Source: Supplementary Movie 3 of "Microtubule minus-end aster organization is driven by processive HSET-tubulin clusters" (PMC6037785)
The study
The authors use purified proteins, and separately cultured cells, to ask how HSET organises microtubules into higher-order arrays such as bundles and asters, and what each part of the motor contributes.

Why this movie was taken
It is part of the basic single-molecule description of HSET. There are no cells here: purified EGFP-tagged HSET constructs (green) were added with ATP, in low-salt P12 buffer, to GMPCPP-stabilised, non-growing microtubules (magenta, Alexa594-labelled bovine brain tubulin) attached to a coverslip, and filmed by TIRF microscopy at 35 °C. No soluble tubulin is listed in the mix. Three panels are stacked: top, full-length EGFP-HSET (50 pM); middle, EGFP-HSET delMotor, lacking the C-terminal motor domain (50 pM); bottom, EGFP-HSET delTail, lacking the N-terminal tail domain (250 pM, five times more concentrated). The printed clock runs from 0.0 to 10.0 s over 101 frames, about 0.1 s apart. Scale bar 1 µm.

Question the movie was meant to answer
How do individual molecules of each construct behave on a microtubule, and does removing the motor or the tail domain change that behaviour?

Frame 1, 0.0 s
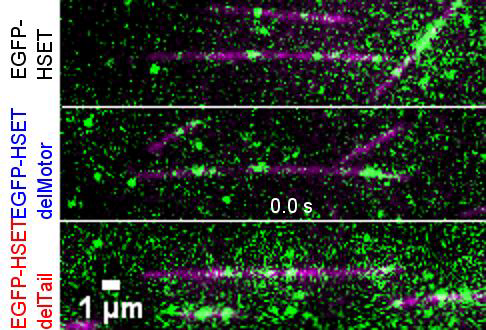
HSET is a homodimeric kinesin-14: two C-terminal motor domains joined by a coiled-coil stalk to N-terminal tails. The motor domains hydrolyse ATP and drive toward microtubule minus ends, while the tail carries a second, ATP-independent microtubule-binding site. With a binding site at each end, HSET can crosslink two microtubules and slide them, which helps focus spindle poles. In related kinesin-14s such as Ncd, a lone dimer usually takes no long processive runs, and the tail can hold on weakly enough to diffuse along the lattice. Removing one domain at a time asks which of them keeps a single molecule attached and which one moves it.

All three constructs are already on the stabilised lattice: full-length HSET, delMotor and delTail each form discrete EGFP spots along the microtubules, so either end of the molecule can probably bind without the other. A steep microtubule in the full-length panel and one stretch in the delMotor panel carry longer, brighter patches, either several molecules or one that moved during the exposure. The delTail panel has a heavier EGFP haze, as expected at five times the concentration, so its occupancy cannot be read as equal affinity. Spots away from microtubules are probably stuck to the glass. Dwell time and motion cannot yet be judged, and no polarity mark shows the minus ends.

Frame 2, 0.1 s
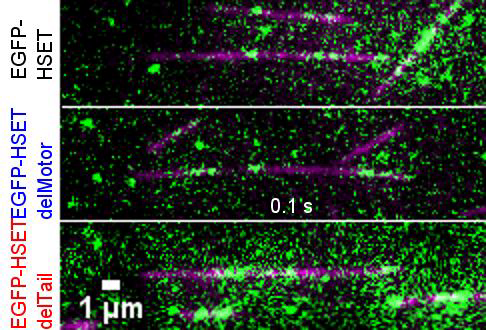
In all three panels, EGFP molecules stay on the lattice through this first 0.1 s, so binding at many sites outlasts one exposure. Full-length HSET holds its main sites on the long microtubule, and delMotor keeps its two brightest sites without any motor domain, which fits the tail anchoring it. delTail also remains bound, presumably through its motor domains.

The delMotor patch near one microtubule end has dimmed and now looks like two neighbouring spots, and the long full-length patch on the steep microtubule looks more compact. Molecules diffusing along the lattice, or one leaving, could do this, but so could photon noise, so one frame pair cannot count as movement. ATP-driven stepping would not show yet: the kinesin-14 Ncd moves microtubules at about 0.06 to 0.27 µm/s (PMC5992172), no more than about 30 nm per frame, whereas a weakly held tail could diffuse a tenth of a micrometre or more. Several off-lattice spots have stayed put, supporting the idea that they are stuck to glass.

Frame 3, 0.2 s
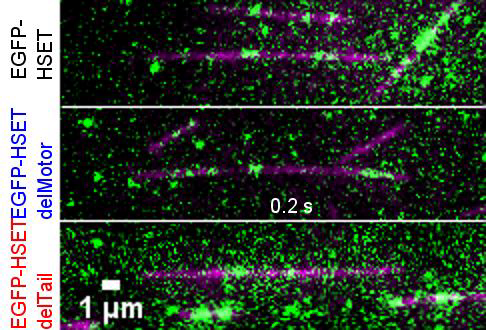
In the delMotor panel, the tail-bound molecules near one microtubule end seem to have been rearranged within 0.1 s. The two neighbouring spots now form one continuous streak nearly 2 µm long, and the weaker signal toward the tip is gone. Without motor domains this cannot be stepping. Tail-anchored molecules diffusing during the exposure could smear the signal this way, probably more than one molecule given the streak's length, though binding, unbinding and noise remain possible. The central delMotor spot has barely shifted, so not every molecule is visibly mobile on this timescale.

delTail has lost most of its signal near the end of the long microtubule, which would fit a motor domain letting go, but blinking or photon noise could also explain it. Its brighter clusters on the other microtubules persist. Full-length HSET keeps its main sites and the patch on the steep microtubule, while its signal near the end of the long one weakens. None of the constructs yet shows directed travel.

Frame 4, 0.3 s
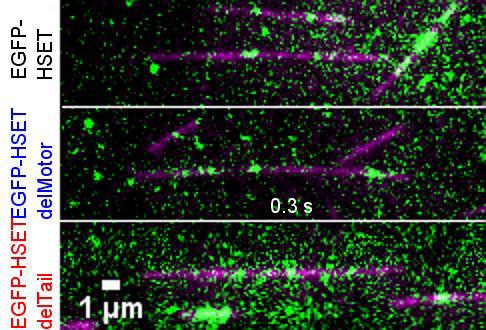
The tail-anchored delMotor molecules near the microtubule end have redistributed again: the streak has drawn into one bright spot on its inner side, with a weaker one toward the tip. Spots, then streak, then spots again within 0.3 s, without net advance toward either end, fits back-and-forth diffusion on the lattice better than transport. A weakly held protein diffusing at around 0.1 µm²/s would cover only about 0.15 µm per frame, so the nearly 2 µm streak probably came from several molecules, with photon noise shaping its outline. The central delMotor molecule remains in place.

delTail has lost the bright signal at the near end of the right-hand microtubule, while the cluster farther along persists. Release by the motor domains is plausible, though blinking or bleaching would look the same. Full-length HSET keeps its main spot on the long microtubule and its patch on the steep one, still without measurable directed movement.

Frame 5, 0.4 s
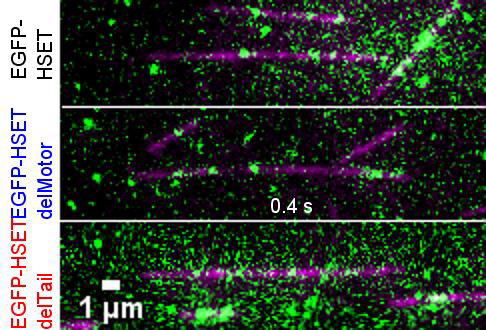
Full-length HSET now gives a hint of mobility: its main spot on the long microtubule, elongated a frame ago, is compact and centred roughly 0.3 µm toward one end. A shift that size in 0.1 s would need about 3 µm/s, far beyond kinesin-14 stepping, so if real it is probably a diffusive excursion by a weakly held molecule. Two molecules, one of which dimmed or left, could produce the same shift, and one frame pair cannot separate these.

delMotor again shows uneven behaviour. Its central molecule stays within about 0.1 µm of its site, while the bright spot near the microtubule end has spread without that stretch of lattice losing signal overall, as rearrangement rather than release would give. The paired spots on the other side sit slightly farther apart. Tail binding without a motor therefore keeps molecules attached but lets some of them rearrange.

delTail keeps its central spot on the long microtubule and its main clusters, with weaker sites flickering within the haze, so neither release nor stepping can be assigned.

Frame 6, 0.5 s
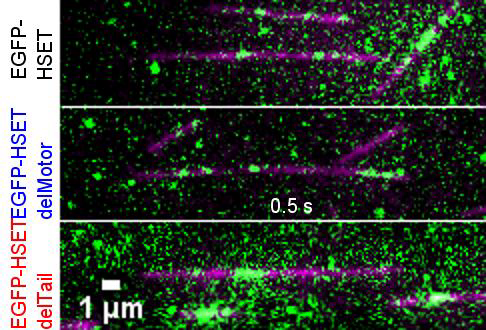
DelTail probably gained molecules on the long microtubule: a bright patch nearly 2 µm long now covers a stretch that held only weak spots 0.1 s ago. Capture from solution by the motor domains is the simplest explanation, helped by the fivefold higher concentration. The patch is too long for one stationary molecule, so several may have landed, or an aggregate, or something moved during the exposure. The central spot farther along has faded, but stepping could not have carried it over 2 µm in one frame. Whether the new signal lasts will separate stable binding from a brief encounter.

The paired delMotor spots, which had moved apart, are now closer, about 1.3 µm rather than 1.9 µm. This reversal strengthens the case for tail-mediated diffusion, while the central molecule again stays in place. Full-length HSET's main spot has broadened without continuing its earlier shift, and its lower signal on the steep microtubule has weakened, so directed travel remains unsupported.

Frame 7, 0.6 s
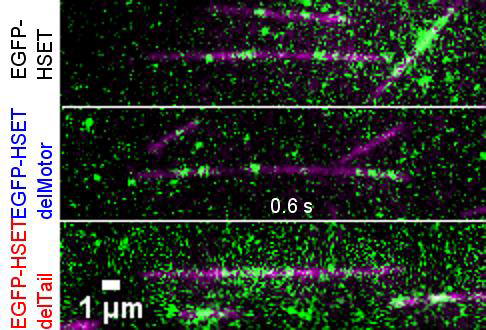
DelTail's new signal on the long microtubule is already breaking up: the nearly 2 µm patch that appeared 0.1 s ago has thinned into separate spots and lost roughly a third of its added signal. This fits a short encounter better than stable binding, with motor domains alone holding molecules only briefly in ATP, though diffusion or an aggregate drifting through the TIRF field would look similar. The central delTail spot, missing 0.1 s ago, is back in place, and signal has returned at the near end of the right-hand microtubule, where it vanished at 0.3 s. Fresh binding at the fivefold higher concentration could explain both, but so could blinking or noise, so a one-frame loss need not be release.

Full-length HSET gives a compact spot about 2 µm from its main site on the long microtubule, too far for stepping and probably a new landing. Its patch on the steep microtubule has lengthened.

delMotor's central molecule and paired spots persist, the pair now about 1.1 µm apart, while its streak near the other end has split into spots. Tail-bound molecules thus remain attached without net travel.

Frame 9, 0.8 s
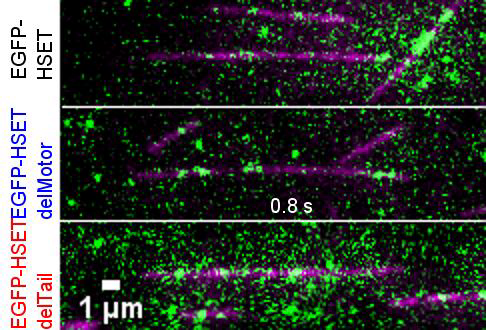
Tail-bound delMotor is less fixed at its central site than it first looked. The compact central signal has widened to roughly 0.8 to 1 µm and remains split or elongated into 0.8 s without moving steadily either way. Without motors, the tail molecule may be diffusing during the exposure, or a second may have bound beside it. Near the microtubule end, scattered delMotor signal has merged and then condensed, while the other pair stays a little over 1 µm apart, so attachment again comes without net travel.

Full-length HSET's extended patch on the steep microtubule has resolved into a main cluster and a separate spot nearly 2 µm away, pointing to more than one molecule or group. On the long microtubule, the spot seen at 0.6 s is weaker but still at the same site at 0.8 s, so the molecule has probably stayed bound and only its brightness fluctuates.

delTail's patch on the long microtubule has fallen back to the earlier level by 0.7 s, confirming a short encounter. Its signal at the near end of the right-hand microtubule is again almost gone, while the cluster farther along persists. Short motor-domain encounters fit, but blinking still does too.

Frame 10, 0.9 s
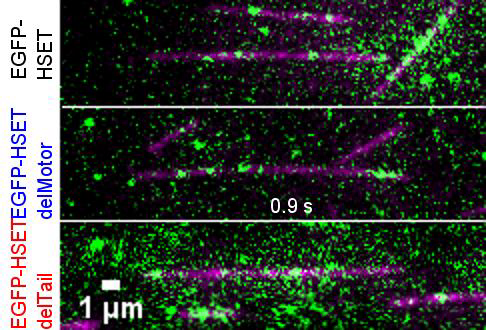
A tail-bound delMotor molecule seems to have made another diffusive excursion: of the paired spots, the inner one has moved about 0.4 to 0.5 µm away while its partner has not measurably shifted, widening the pair from about 1.1 to 1.6 µm. Because only one partner moved, drift of the microtubule is not the cause. The central signal, split at 0.8 s, is mostly compact again and lies about 0.4 µm toward that pair, with a weak remnant behind. Without a motor domain, thermal diffusion is the likely driver, though a swap between molecules could look alike.

delTail has lost the spot near one end of the long microtubule, and another has appeared about 1.2 µm closer to the tip. Stepping could not cover that, so release and a fresh landing are more likely; its central cluster persists.

Full-length HSET gives compact signals on both shallow microtubules, each only about 0.3 to 0.7 µm from signal seen in the preceding 0.2 s, so molecules already bound have probably shifted, although fresh landings are possible. Its cluster on the steep one has dimmed. Directed travel is still not evident.

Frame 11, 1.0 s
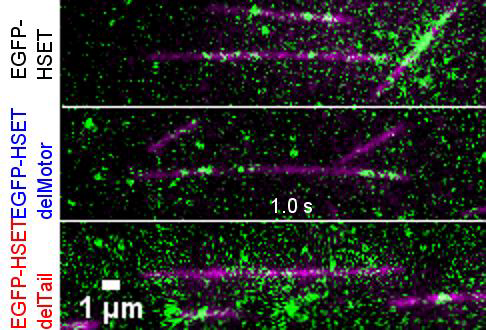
Tail-bound delMotor reverses again. The inner spot of the pair, which had moved away at 0.9 s, lies about 0.3 µm back toward its partner, narrowing the gap from roughly 1.6 to 1.2 µm. Out-and-back displacement without a motor domain fits thermal diffusion of a tail-held molecule. Near the microtubule end, the streak has separated into two groups about 1.6 µm apart, so it probably held several molecules.

delTail has lost the spot that appeared near the long microtubule's end 0.1 s ago, and its central signal has faded too. This adds to the case for brief motor-domain encounters, although blinking remains possible. The cluster on the right-hand microtubule still persists, so not every delTail signal is short-lived.

Full-length HSET now covers about 4 µm of the steep microtubule almost continuously where clusters were separate. Stepping could not spread it that fast; several diffusing molecules or fresh binding are likelier. Its other main sites stay occupied, without clear directed travel.

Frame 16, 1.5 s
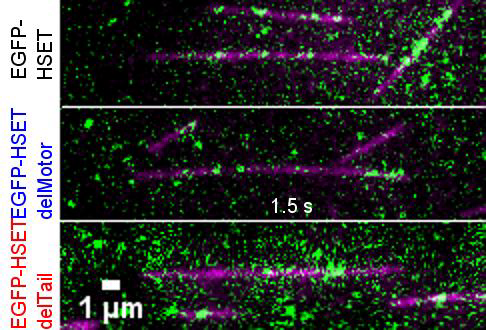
Tail-bound delMotor keeps wandering: the inner spot of the pair has moved about 0.6 µm toward the central molecule over 0.5 s, while that molecule stays put. It has no motor domain, so a one-way run this short is probably chance diffusion. Near the microtubule end, delMotor signals drew together and spread into a streak that now reaches the tip; signal has also built up at one end of the short microtubule, probably from diffusion or new binding.

delTail behaves differently, with motor domains holding a few fixed sites while others turn over. The central signal lost by 1.0 s does not return; instead, a site roughly 1.7 µm away brightens at 1.1 s and stays within about 0.3 µm for several frames. A second site nearer the tip has been occupied for over a second and has now broadened into a bright patch, probably as more molecules landed beside it. The right-hand cluster dimmed for one frame and recovered in place, so a single-frame loss need not be release.

Full-length HSET's near-continuous signal on the steep microtubule was brief, resolving again into a main cluster and a spot about 2.3 µm away. Another full-length spot, on the upper shallow microtubule, shifted about 0.3 µm, too fast for typical kinesin-14 stepping.

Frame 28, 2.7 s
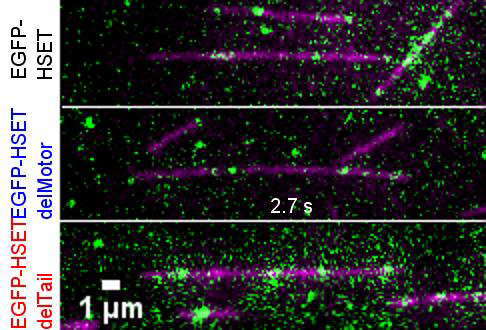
Tail-bound delMotor now gives the clearest diffusive movement so far. Near the microtubule end, the inner EGFP signal moves roughly 1.5 µm away from the tip, mostly between 1.7 and 2.1 s, then stays beside the meeting point with the oblique microtubule through 2.7 s. Without a motor domain this cannot be stepping, and fast travel followed by a halt fits thermal diffusion better than steady transport. The pause may be chance, or the molecule may touch both lattices there. The central molecule has also shifted about 0.4 µm toward its neighbour, which is now faint.

delTail shows motor-domain holding beside brief binding. The broad patch shrinks within 0.2 s, but the site beneath it keeps its signal until about 2.6 s, more than 2 s in all without net movement. As it clears, a new signal near the end of the same microtubule appears at about 2.5 s and stays fixed. The cluster on the short microtubule brightens around 2.3 s and is still strong, so more molecules probably joined.

Full-length HSET wanders within about 0.4 µm around its bright site on the upper microtubule, while its steep-microtubule cluster alternately compacts and spreads. An outer spot ends nearer the upper microtubule's tip, but directed travel remains unproven.

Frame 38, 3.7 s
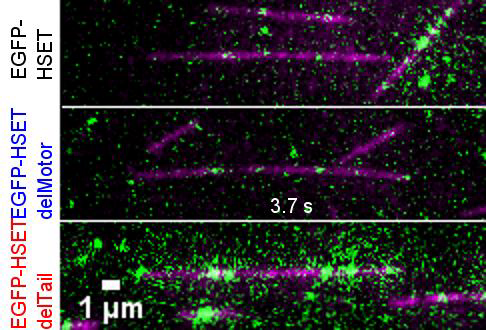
The tail-bound delMotor molecules show that anchoring without a motor still allows long excursions. The central molecule moves about 1 µm away from the junction with the oblique microtubule over this second, in uneven shifts with a brief reversal, ending where its faint neighbour had been. The molecule at the junction moves off, returns part-way, then ends about 1.5 µm farther from the tip. Its departure weakens my suggestion that it was held on both lattices. Halting movement with reversals fits thermal diffusion, so their shared final direction is probably chance.

delTail's motor domains, by contrast, hold fixed positions. The site near the long microtubule's end stays occupied through the whole second within about 0.1 µm, and another is occupied from about 3.0 to 3.7 s just as steadily, while several more last only a few frames. Binding is thus not always brief, although molecules may be replacing one another at one place. The final brightening extends off the lattice, so it is not purely binding.

Full-length HSET near the upper microtubule's end shifts about 1 µm inward along a continuous path, too fast for typical kinesin-14 stepping, so diffusion is likelier. Its steep-microtubule cluster spreads, then condenses again.

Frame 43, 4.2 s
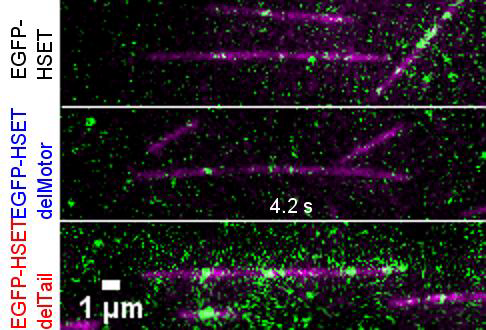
A tail-bound delMotor molecule keeps wandering with no motor to drive it. The one that had left the junction stays put at 3.8 s, slips about 1.1 µm farther away over the next 0.2 s, then dims and lies about 0.5 µm farther on at 4.2 s. Its path can be followed from the junction, so it has probably diffused rather than let go; another weak tail-bound signal lies about 1 µm ahead. Its brighter neighbour barely moves until a 0.2 to 0.3 µm shift in the last frame, so these molecules move independently.

delTail turns over along the long microtubule. The site occupied since about 3.0 s is empty at 3.9 s, and signal reappears about 0.4 µm away by 4.1 s. One bright site is lost after 3.9 s along with the surrounding haze, while another fills at 3.9 s and remains occupied. The site near the end does not move. This suggests motor-domain exchange with a concentrated pool; the short-microtubule cluster persists.

Full-length HSET's outer signal on the upper microtubule, which had moved inward, now appears as two, one staying inside and one about 0.7 µm nearer the tip, so at least two molecules were probably there. On the steep microtubule, signal near the lower end wanders by roughly half a micrometre. Both fit diffusion better than directed stepping.

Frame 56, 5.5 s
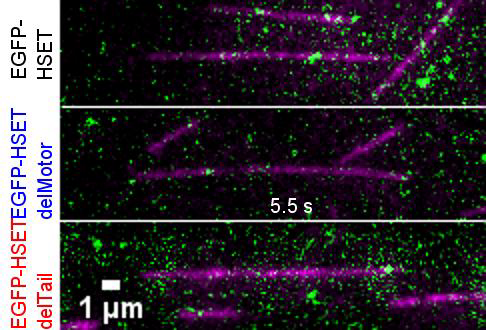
DelTail now empties most of the lattice, as expected if motor domains alone release readily in ATP. Several sites on the long microtubule are still bright at 4.6 s, but by 4.9 s nearly all have cleared. The short-microtubule cluster has shrunk to one fixed spot, and the right-hand cluster, present from the start, fades out by 4.8 s. Glass-bound spots stay bright, so focus loss is unlikely, though bleaching could contribute. The site near the long microtubule's end is the exception, still occupied at 5.5 s after about 3 s. Steady stepping at 0.1 µm/s would have carried it about 0.3 µm, yet it has not moved measurably, so it is paused, immobile or several molecules exchanging in place. A separate right-hand signal lasts from 4.9 to 5.3 s.

The bright delMotor molecule far from the junction hardly moves, while tail-bound signal recurs at the opposite tip. The molecule that came from the junction drifts about 0.7 µm farther by 4.6 s and is gone by 4.8 s.

Full-length HSET loses its large steep-microtubule cluster between 4.4 and 4.6 s; part of it probably disperses, as one signal moves outward about 0.4 µm in 0.2 s. On the long microtubule, one site brightens from 4.4 s, probably by new binding, and stays occupied.

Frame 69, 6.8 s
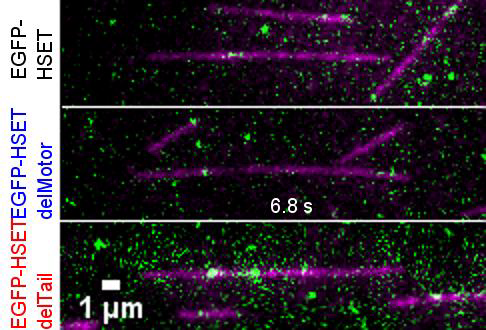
DelTail reloads the lattice it had mostly emptied, so the pool in solution keeps supplying molecules that the motor domains capture, although this cannot show whether the earlier ones left or bleached. A bright cluster joins the short microtubule at about 6.1 s, roughly 1 µm from the weak spot that has stayed there, and is gone by 6.5 s. Two or three sites fill on the long one, one of them holding from 6.5 s. The signal near that microtubule's end keeps its place until 6.2 s, then lies about 0.3 µm nearer the tip within 0.2 s and is gone by 6.8 s. Stillness followed by a quick shift does not look like slow stepping; a hop or a replacement is likelier.

delMotor's bright tail-bound molecule stays attached, wandering back and forth by roughly half a micrometre. Signal near the opposite tip lies about 0.7 µm farther in by 6.0 s and has divided by 6.8 s, one part having moved about 0.7 µm farther inward, again as expected of diffusion.

Full-length HSET does much the same on the long microtubule: one signal moves almost 1 µm one way by 6.2 s, then partly returns, probably by tail-supported diffusion. Another, held for about 2 s, is lost by 6.8 s.

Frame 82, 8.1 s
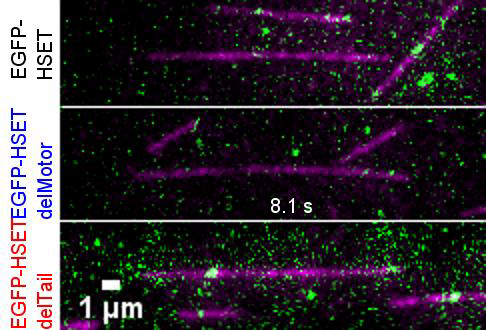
DelTail shows that motor-domain attachment can be both lasting and brief on one lattice. Its brightest site on the long microtubule, occupied since 6.5 s, stays within about 0.05 µm through 8.1 s. Steady stepping at 0.1 µm/s would have carried it about 0.16 µm, so this signal is not stepping steadily; it probably holds several molecules, an aggregate or an immobile motor. The strong neighbour is gone by 7.2 s, while another site nearer that tip builds from 7.2 s and clears between 7.9 and 8.1 s. Signal near the opposite end reappears at 7.2 s and lies about 0.3 µm nearer the tip by 7.9 s, a shift too quick for stepping. A new right-hand cluster holds from 8.0 s. A bright patch at 7.9 s lies largely off the lattice, so some flashes are probably material drifting through the TIRF field.

delMotor's long-held molecule vanishes by 6.9 s and does not return, through release or bleaching; weaker tail-bound signals persist nearer the other tip.

Full-length HSET rebuilds a cluster on the steep microtubule by 7.7 s. On the long one, its signal stays put until about 7.9 s and then dims, while a second, already visible about 1 µm away, wanders to roughly 1.5 µm away. They overlap in time, so two molecules are likelier than one jumping.

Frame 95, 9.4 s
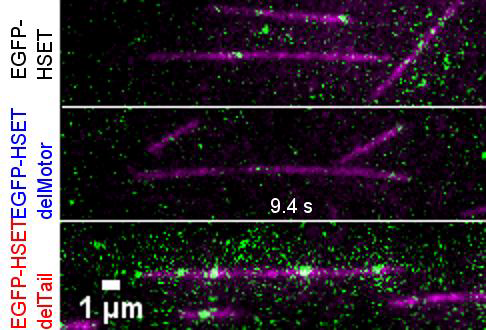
DelTail keeps exchanging between the lattice and the pool in solution, and even large motor-bound clusters can leave quickly. On the right-hand microtubule, its cluster grows into two very bright patches by 8.8 to 9.0 s, weakens by 9.2 s and is gone by 9.4 s, while the short microtubule regains a cluster only at the end. A new site on the long microtubule appears at 9.0 s, lies about 0.8 µm away by 9.2 s, then stays put; that jump is too fast for stepping, so replacement or diffusion is likelier. The site held since 6.5 s has not moved measurably, remaining as still as spots stuck to the glass, so it gives no sign of stepping.

Two weak tail-bound delMotor signals coexist near the tip: one flickers in place, while the other, about 1.5 µm farther in, wanders and lies about 0.8 µm from it by 9.3 s, as expected of diffusion.

Full-length HSET near the upper microtubule's end brightens at 8.8 s and moves about 0.4 µm toward the tip by 9.4 s, mostly after 9.1 s and too fast for typical kinesin-14 stepping. On the long microtubule, its signal wanders over about 1 µm with a reversal, and its steep-microtubule cluster thins into scattered spots. Directed travel remains unproven.

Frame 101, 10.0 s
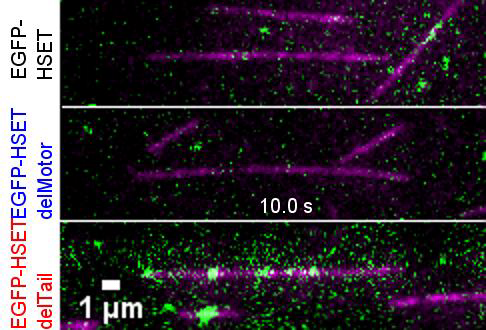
DelTail shows at the end that motor domains alone give both lasting and fast-changing occupancy. One bright site on the long microtubule holds to within about 0.1 µm throughout. Another signal jumps roughly 1.5 µm away by 9.6 s, stays until 9.8 s, then lies about 1 µm back by 10.0 s. Both changes are too fast for stepping, so replacement or diffusion is likelier. A new site fills from 9.8 s, and the short-microtubule cluster grows beyond the lattice, so it is probably partly an aggregate.

Full-length HSET keeps its site near the upper microtubule's end until 9.8 s, then fades, by release or bleaching. Scattered spots on the steep microtubule gather into a streak from 9.8 s, probably by diffusion or binding.

The central delMotor signal shifts about 0.4 µm and is gone by 9.9 s, leaving little on its lattices. Over ten seconds, tail and motor domains each support binding. Molecules with a tail wander back and forth as diffusion predicts, whether or not they have a motor, whereas the longest-held delTail sites stay still. No construct shows a sustained one-way run at stepping speed, although brief or rare steps could be missed.

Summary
HSET can hold a microtubule at either end: its motor domains bind it in an ATP-dependent cycle, and its tail binds independently of ATP. At 0.0 s all three constructs occupy the lattice. Tail-bound delMotor molecules stay attached while wandering. One leaves the region near a microtubule tip, pauses by a junction at about 2.1 to 2.7 s, and is about 5 µm from its start by 4.6 s; the central one moves about 3 µm in halting shifts by 4.8 s, then wanders back and forth until it vanishes by 6.9 s. Full-length HSET follows similar reversing paths on all three of its microtubules; its large cluster on the steep one disperses by 4.6 s. delTail hardly wanders. It holds fixed sites, such as those occupied from about 2.5 to 6.2 s and 6.5 to 10.0 s, among many visits lasting a few frames, clearing most sites by 4.9 s and reloading by 6.1 to 6.8 s. By 10.0 s little delMotor remains and full-length signal is dimmer but still on all three microtubules. Some glass-bound spots have also faded, so bleaching contributes alongside release.

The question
Largely answered for mobility. Full-length HSET diffuses both ways, with an apparent diffusion coefficient of roughly 0.1 µm²/s. Removing the motor leaves binding and mobility intact (roughly 0.3 µm²/s), so the tail is sufficient for both. Removing the tail lowers mobility to about 0.02 µm²/s, suggesting that the tail supports diffusion. These values rest on few tracks, and exchange of molecules cannot be excluded for each one. No construct makes a sustained one-way run at stepping speed: the longest-held delTail sites move less than about 0.02 µm/s, where steady motion of 0.1 µm/s would have been visible. In another reconstitution HSET alone was also mostly diffusive, with frequent reversals (PMC13265731). In this study's movie with 2 µM soluble tubulin, 10 nM HSET does run one way over several micrometres, which nothing here does. The fivefold higher concentration, haze and clusters prevent a fair comparison of affinity or dwell time, and brief single steps would be missed.

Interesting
First, delTail repeatedly gathers into bright clusters on the short microtubule, at 0.0, 2.2 to 4.2, 6.1 and 9.4 s, around a weaker spot that persists between most of them. This could mean assemblies of motors landing together, or simply aggregates, since some signal extends off the lattice. Confidence is low; photobleaching step counts, mass photometry and a concentration series would test it.

Second, full-length HSET loads the steep microtubule more heavily than its neighbours, notably at 0.0 to 1.0 s. Its tubulin signal is no brighter than theirs, so a bundle is unlikely; a lattice difference, an aggregate that landed there or uneven illumination, as the nearby haze is also brighter, could explain it. Confidence is low; compare HSET binding per tubulin on many microtubules after flat-field correction.

Third, a delMotor signal pauses beside the junction of two microtubules from about 2.1 to 2.7 s. A dimer's two tails might touch both lattices and slow diffusion, which would aid crosslinking. The same molecule also pauses away from the junction at 3.5 to 3.8 s, so chance is enough to explain it. Confidence is very low; map dwell times at many crossings, with single-tail constructs as a control.

